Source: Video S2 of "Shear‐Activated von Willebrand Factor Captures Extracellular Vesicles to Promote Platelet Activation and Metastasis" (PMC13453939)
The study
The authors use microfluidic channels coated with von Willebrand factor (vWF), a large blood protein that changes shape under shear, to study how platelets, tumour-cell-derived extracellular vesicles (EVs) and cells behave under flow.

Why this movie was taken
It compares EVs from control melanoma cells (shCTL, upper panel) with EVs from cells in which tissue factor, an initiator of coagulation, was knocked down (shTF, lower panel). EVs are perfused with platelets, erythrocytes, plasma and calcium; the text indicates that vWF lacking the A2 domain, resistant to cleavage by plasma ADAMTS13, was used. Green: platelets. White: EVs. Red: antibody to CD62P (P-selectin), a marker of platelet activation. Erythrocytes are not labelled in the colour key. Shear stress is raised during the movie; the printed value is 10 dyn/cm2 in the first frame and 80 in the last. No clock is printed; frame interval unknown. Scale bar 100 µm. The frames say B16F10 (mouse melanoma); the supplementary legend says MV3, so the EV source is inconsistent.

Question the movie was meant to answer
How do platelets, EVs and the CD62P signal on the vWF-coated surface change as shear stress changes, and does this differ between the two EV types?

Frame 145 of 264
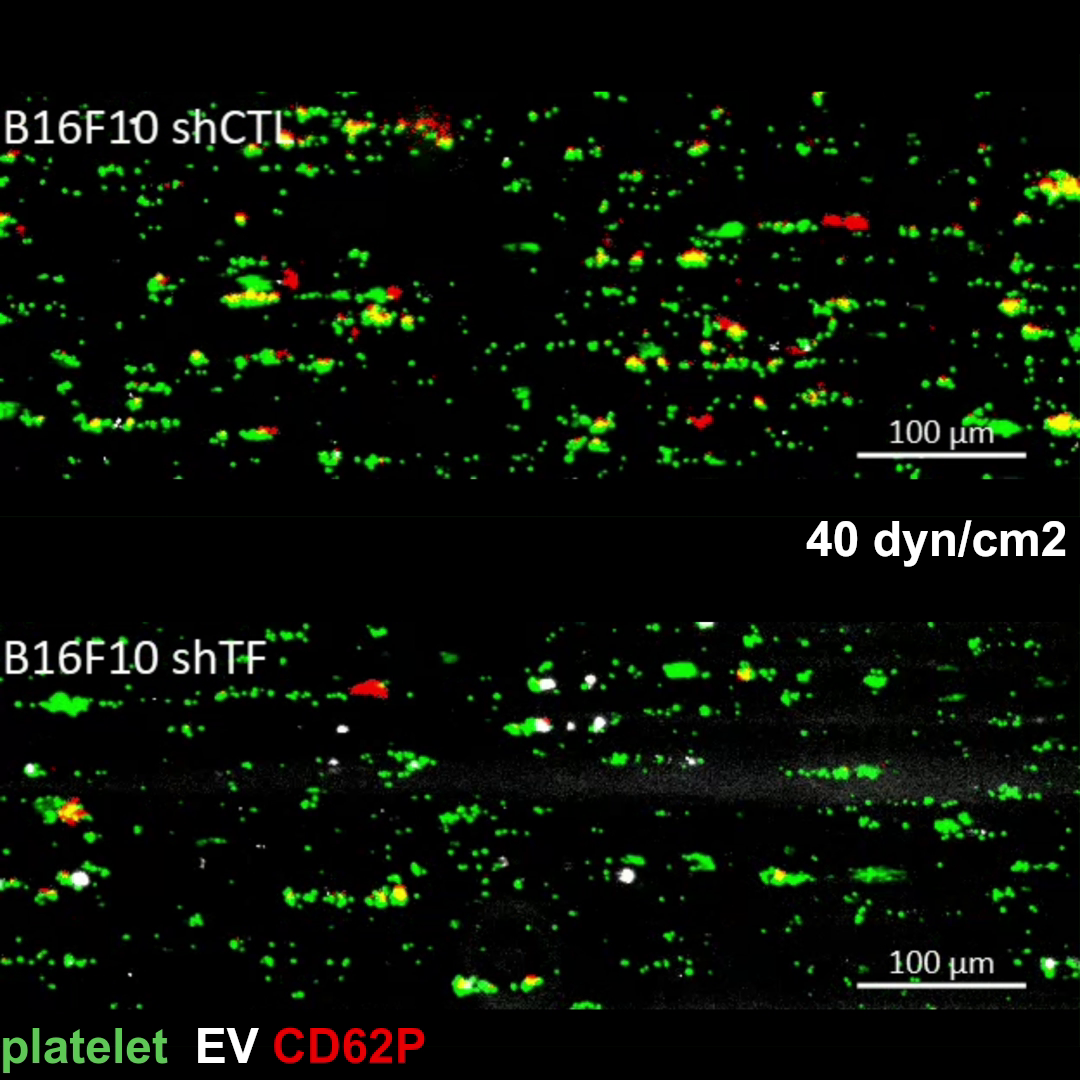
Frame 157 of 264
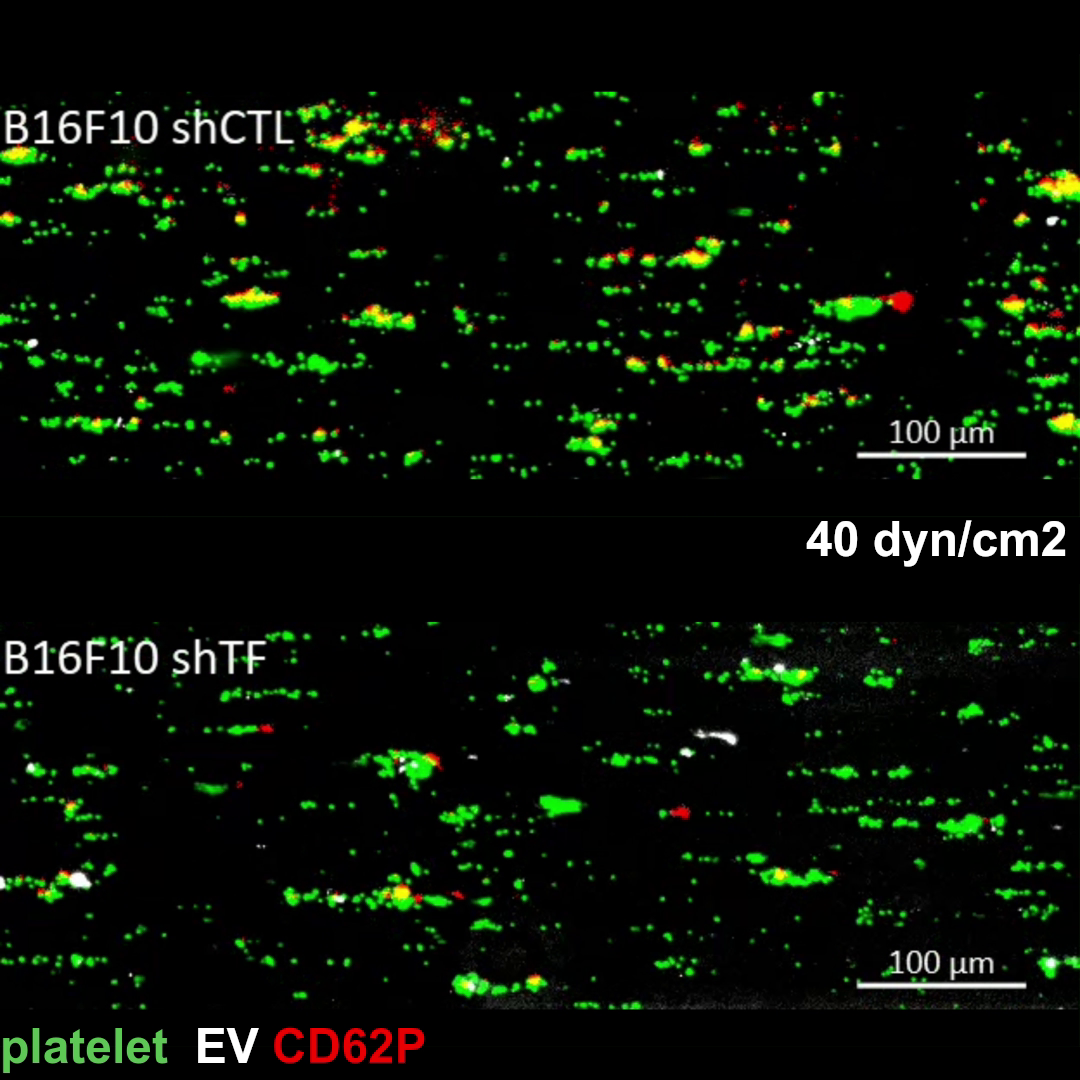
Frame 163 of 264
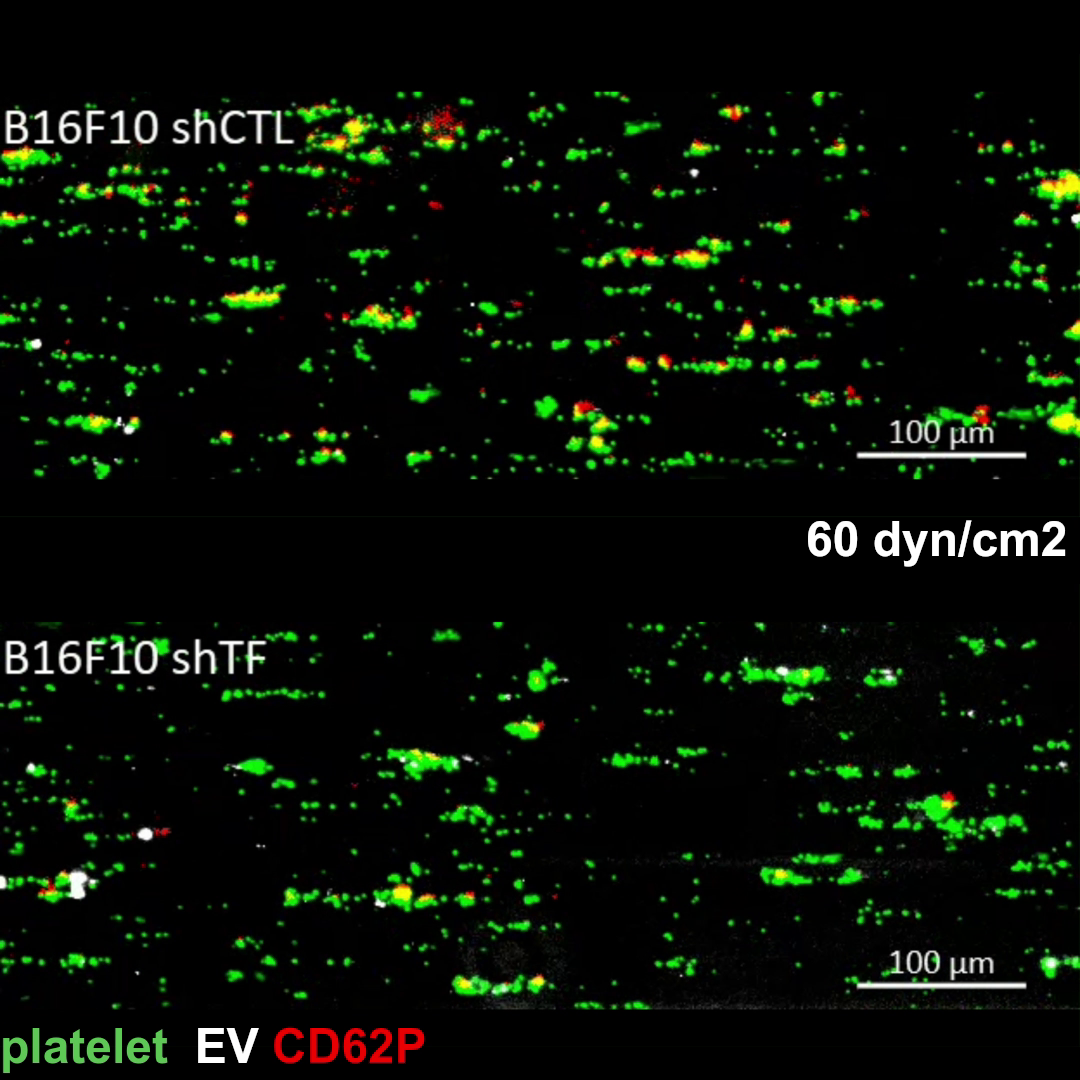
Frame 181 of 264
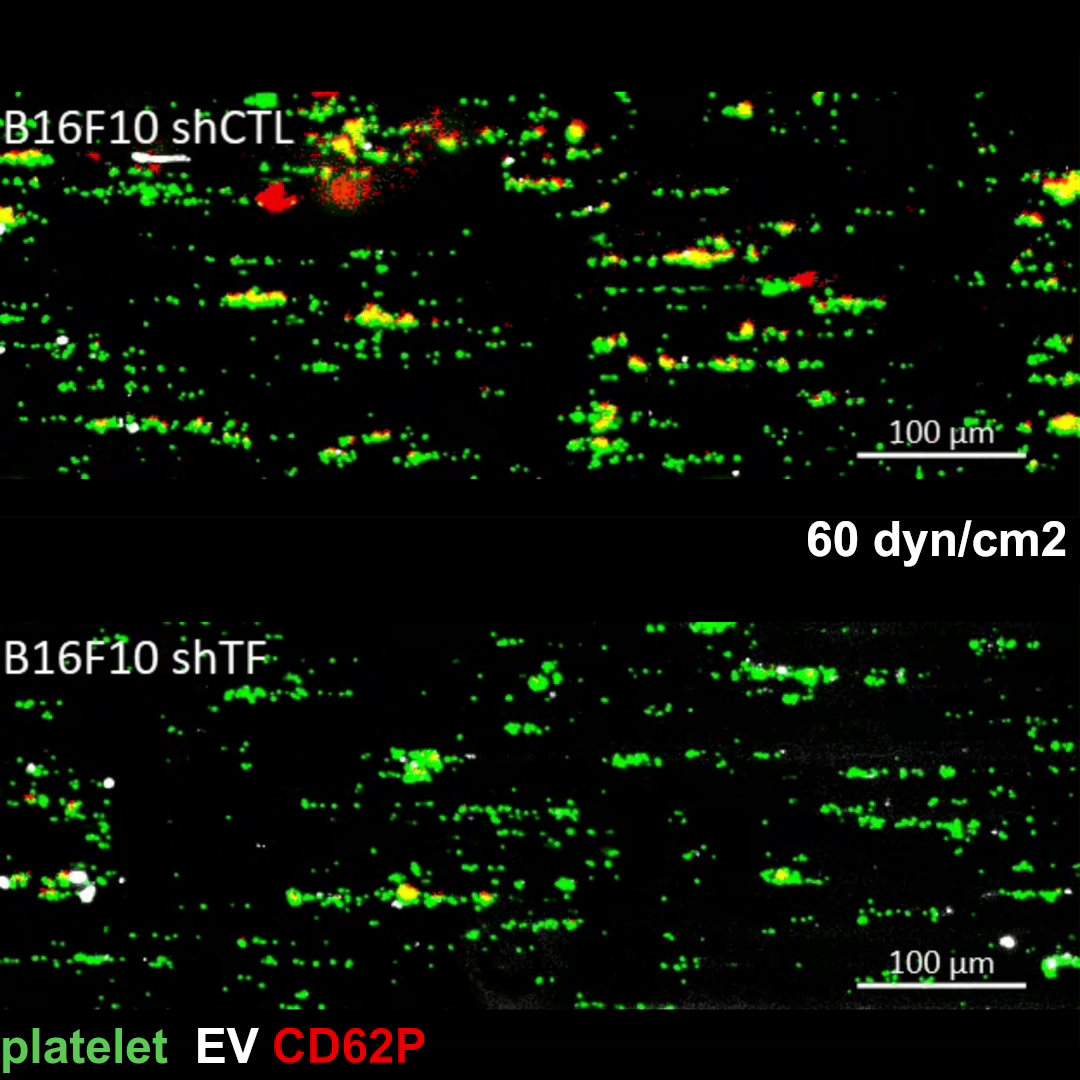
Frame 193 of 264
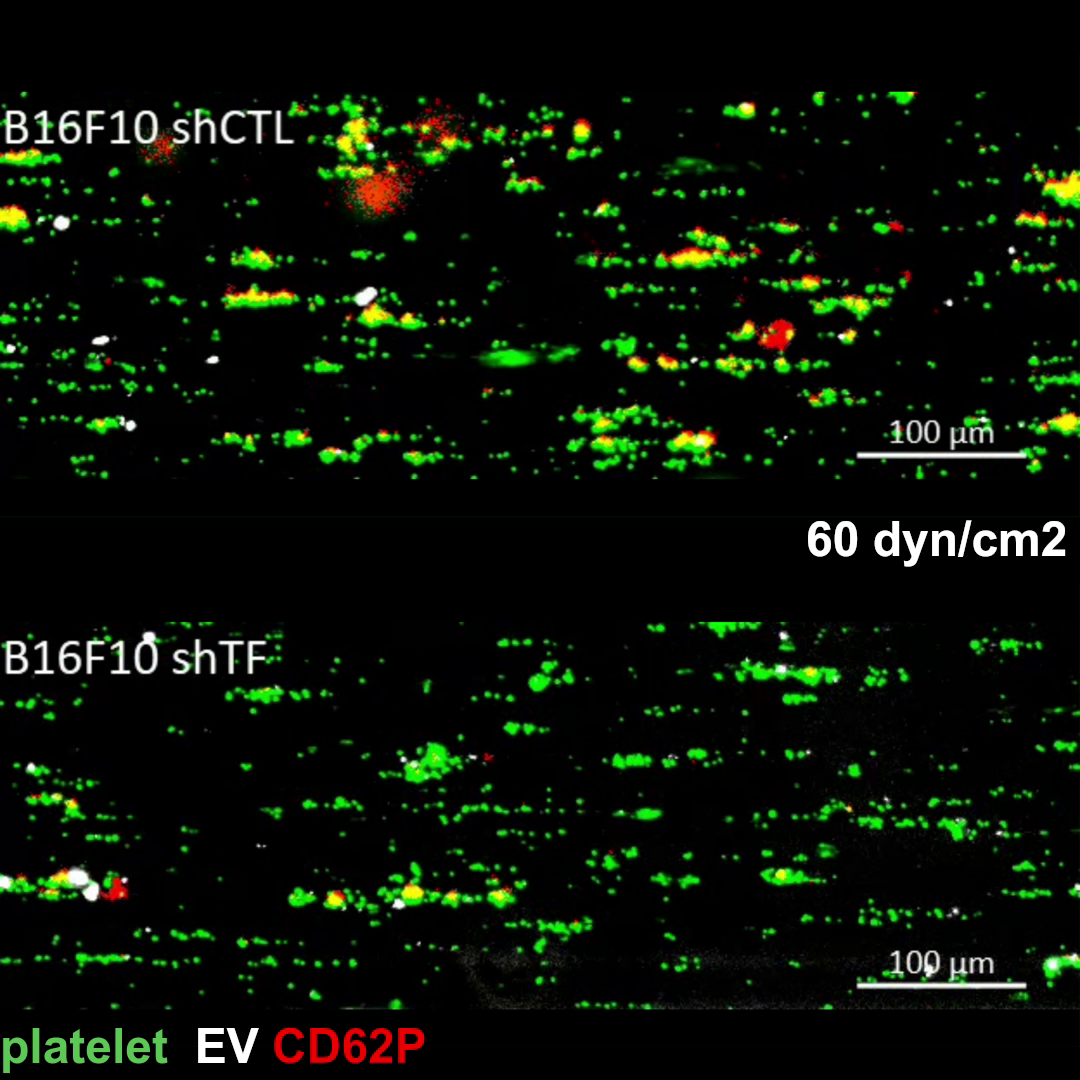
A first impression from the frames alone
EVs slide along the surface and leave a beaded line. The notes record EV displacements of roughly 5-30 µm without immediate loss in both channels. With shTF EVs, small EVs form a line of about 50 µm ahead of a large one at 251-253, and a similar large EV lies at its far end at 259. A yielding vWF strand with bonds that break and re-form could explain both the slip and the beads. A clump shedding smaller EVs as it travels would also leave such a trail. The positions are seen; the tether and the shedding are guesses.

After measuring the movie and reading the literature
Tumour vesicles creep downstream along with bound platelets
On a surface coated with the clotting protein vWF, vesicle spots from melanoma cells creep slowly downstream, mostly when they touch platelets, and the one clear row of small vesicle dots lies ahead of the large vesicle clump, so that clump did not leave it as a trail.

What cannot be tested comes first: vWF is unlabelled here, and there is no EV movie without platelets or on a control surface. The tether proposed by the first reader is therefore untested, and the one surface control goes against it, since the few scorable platelet tiles on BSA also creep downstream (n=32).

The sliding itself is real. The movie has 44 distinct images, each held six times, about 3.4 s apart if the 150 s ramp of Fig. 7 applies (inference). With a linker that has no preferred direction, 76 of 86 EV tracks of five or more images end downstream; 44 of 86 move more than 5 um that way and 1 of 86 the other way. The clearest of them, one large shCTL spot, moves about 70 um between 199 and 223 and leaves no EV dots behind. Jumps over about 10 um in shTF cannot be told from new arrivals, and most spots are seen only once.

The EVs share this creep with the platelets. Tracks touching platelets move at a median of 0.70-0.76 um per image; those nearly free of platelets at 0.03-0.11, with 4 of 13 moving over 5 um against 40 of 73. EV and local platelet steps agree within 1.5 px in 357 of 538, but step-by-step correlation is weak (r about 0.2), so EVs are not simply glued to their neighbours. Neighbouring tiles differ in speed, which rules out a plain stage shift. Towing by platelet aggregates is favoured; an EV's own bonds are not excluded.

The beaded line, one line in shTF, is there. Three beads stood on the row at 235 and 241, before the large spot came at 247, and at 247-253 the beads lie downstream of it, where a trail cannot be. After the apparent 80 um jump at 259 there are 3 beads on the stretch that had 8. Shedding by this clump does not fit. Break-up of an earlier clump, seen at 223, stays open, and the jump may be two EVs.

The source paper shows EVs on labelled vWF (Fig. 5H) and an EV dot line without platelets (Fig. S5B); Figures 6-8 and S6-S8 give stills, counts, areas and rates but no EV motion. Rolling VWF-platelet aggregates, stronger with del-A2 vWF (PMC7488753), and platelet translocation (PMC5527092) are known. What is left as new is small: bound tumour EV spots take part in that creep. Labelled vWF, fast imaging and EVs without platelets would decide the cause.

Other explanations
1. A travelling clump sheds beads (about 7%). Against: beads lie downstream at 247 and 253 and three predate the spot; the sliding shCTL EV, 1 object, left none; beads over x 670-770 fall from 8 to 3 by 259. For: integrated row signal grew with the beads (22.5k to 103.8k, 241-247), which separate arrival or a clump already breaking up would both give; a large spot at x 730 in 223 was gone at 229 and beads stood at 719 and 744 at 235, so break-up of that earlier clump is open. Large spots are saturated, so dimming is a weak test.
2. Separate arrivals for the 80 um step 253-259 (about 50% for that step). For: shTF pairs at 34-80 px are 69 forward vs 57 backward. Against: same row, similar signal, old spot lost at once.
3. EVs slide by their own vWF bonds (about 15-20%). For: 4 of 13 platelet-free tracks move >5 um and 11 of 13 go downstream. Against: their median is near zero.
4. Stage drift or splice (about 3%). Against: neighbouring speeds differ.
5. Free-flowing EVs caught once: likely for many single-image spots, about 5% for the 86 tracks.

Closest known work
Nearest opened: PMC7488753 (passages): on vWF-coated channels platelets roll, decorate strings that stretch and detach, and VWF-platelet aggregates roll along the surface, with gain of function for del-A2 vWF. Same surface and motion; differs in having no EVs. 
PMC5527092 (opened, passages): stop/start platelet translocation on vWF, mean 2.3 (pregnant) and 4.5 um/s (control). Differs: platelets; median EV creep here is slower (about 0.2 um/s), the one large shCTL EV about 5 um/s, both at an inferred 3.4 s per image. 
PMC13453939 (source, opened): EV binding to vWF fibres, clustering, a pictured EV line; no motion analysis. 
Search results only, not opened: PMC12687593 (reversible VWF-platelet aggregates, simulation), PMC6696590 (VWF-A1 nanoparticles under flow), PMC8993768 (platelet microvesicles and VWF). 
Left as new: that bound tumour EV spots share this downstream creep. Eight searches found no report of it, but cover only open titles and abstracts.

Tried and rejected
Shedding by the moving clump: rejected for this line on bead position and timing. Rigid drift: rejected on spread of local speeds. BSA as a no-slip control: came out against vWF dependence (85-100% of scorable tiles forward, n=32, small and selected). Platelet-free sliding: 4 of 13 tracks, median near zero, so not claimed. EV locked to neighbouring platelets step by step: not supported (r 0.18-0.19). One 80 um slide at 253-259: not proven. shCTL/shTF difference in creep: 0.69 vs 0.70 um/image, none. Forward-gated linker replaced by an unbiased one.

